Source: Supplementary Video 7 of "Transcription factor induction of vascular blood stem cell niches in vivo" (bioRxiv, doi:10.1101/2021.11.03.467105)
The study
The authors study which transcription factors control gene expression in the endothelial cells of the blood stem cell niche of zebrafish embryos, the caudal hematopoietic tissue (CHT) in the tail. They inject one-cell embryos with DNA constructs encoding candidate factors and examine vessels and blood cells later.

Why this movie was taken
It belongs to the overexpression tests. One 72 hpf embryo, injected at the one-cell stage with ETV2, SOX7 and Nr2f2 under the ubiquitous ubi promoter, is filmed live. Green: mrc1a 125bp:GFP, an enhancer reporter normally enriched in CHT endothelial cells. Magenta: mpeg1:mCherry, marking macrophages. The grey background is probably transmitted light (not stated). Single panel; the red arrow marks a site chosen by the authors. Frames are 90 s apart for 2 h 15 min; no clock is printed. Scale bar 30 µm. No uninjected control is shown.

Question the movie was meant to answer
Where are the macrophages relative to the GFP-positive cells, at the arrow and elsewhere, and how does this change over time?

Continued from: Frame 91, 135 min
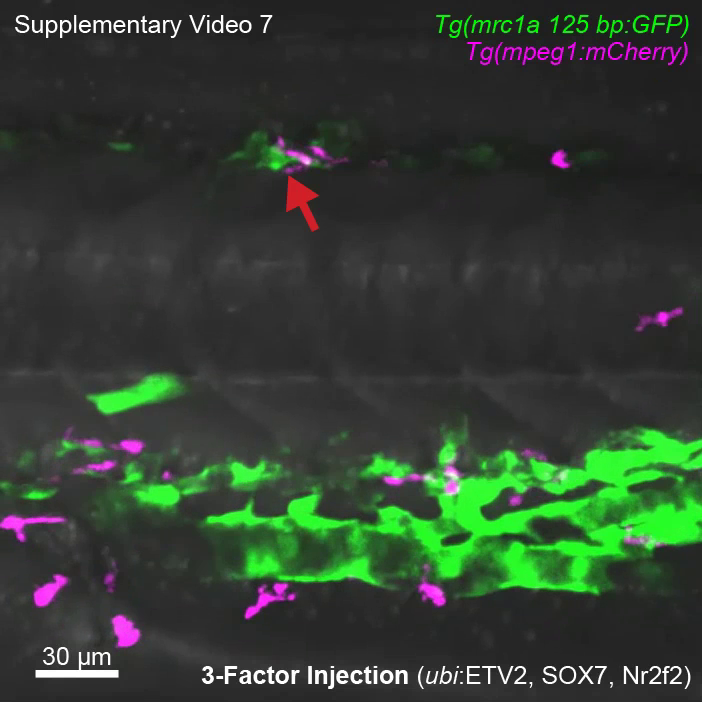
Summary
The caudal hematopoietic tissue is a venous plexus whose endothelial cells enclose blood spaces, and macrophages patrol it. Here mrc1a:GFP marks that plexus and also a small dorsal cluster, possibly induced by ETV2, SOX7 and Nr2f2. The endothelial scaffold kept its layout for 135 min while macrophages rounded, branched and crawled around it. At the cluster, macrophages first touched both sides (0-25 min), then mainly one border (27-60 min). One advanced into the cluster at about 66 min and crossed to its process by 72-78 min. Macrophages stayed on that side, remodelling, and lay along and over the GFP-positive cells from 129-132 min. The cluster stayed in place but changed shape: its brightest body, one spindle at first, pinched into two lobes at 66-69 min as the macrophage crossed, and the lobe away from the process shrank after 96 min and was almost gone by 120 min. In the plexus, macrophages met and parted in pockets, explored ventral tissue, and one was probably carried by flow at 125 min.

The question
The movie answers this partly. At the arrow, macrophage signal overlaps the cluster or lies within about 1.5 µm of it in every frame, with overlap nearly lost around 42-45 and 78-82 min. It lies mostly on one border at 50 min, along the process and dorsal edge at 86 and 110 min, and across the cells at 135 min. In the plexus, macrophages sit along the dorsal edge, in pockets and beyond the ventral wall, with changing contacts. The association is therefore sustained while individual contacts change. Depth is unresolved, so contact, intercalation and uptake cannot be fully separated. In the normal CHT, macrophages engage blood stem cells far more often than endothelial cells (PMC9524573), so an unlabelled blood cell lodged in the cluster could also hold them. Other dorsal macrophages wandered, and without an uninjected control the movie does not show recruitment by the three factors.

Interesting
1. The cluster's brightest GFP-positive area falls from about 40 to 16-18 µm², partly by slow shortening and then by loss of one lobe. The pinching coincides with the macrophage's crossing, but the lobe vanishes with no mCherry over it, and the muscle-like cell's brightness is constant. Elsewhere, Etv2-converted muscle cells retract and reshape, and some appear to die (PMC3708712); in another movie of this study a muscle-shaped GFP-positive cell sheds fragments. Confidence in the change is high, in its cause low. Membrane-tagged GFP, an apoptosis reporter and finer optical sections would test this.

2. The oblique, probably muscle, GFP-positive cell has no macrophage against it in any frame. The nearest usually lies about 10-12 µm away, and one extension comes within about 6 µm at 57 min. Reporter activity alone may not suffice for contact; endothelial identity or vessel position may matter. Confidence is low, as this is one cell. Scoring contacts on many ectopic cells, with muscle and endothelial markers and control injections, would test this.

3. A GFP-positive spur on the dorsal plexus carries mCherry at its base throughout the movie. A second mCherry body overlaps its tip until about 93 min, then moves down by 105 min to join the one at the base. It may be a preferred macrophage site, perhaps beside a stem cell. Confidence is moderate for prolonged occupancy, low for function. Photoconverting single macrophages and adding a runx1 or cd41 stem cell reporter would test this.

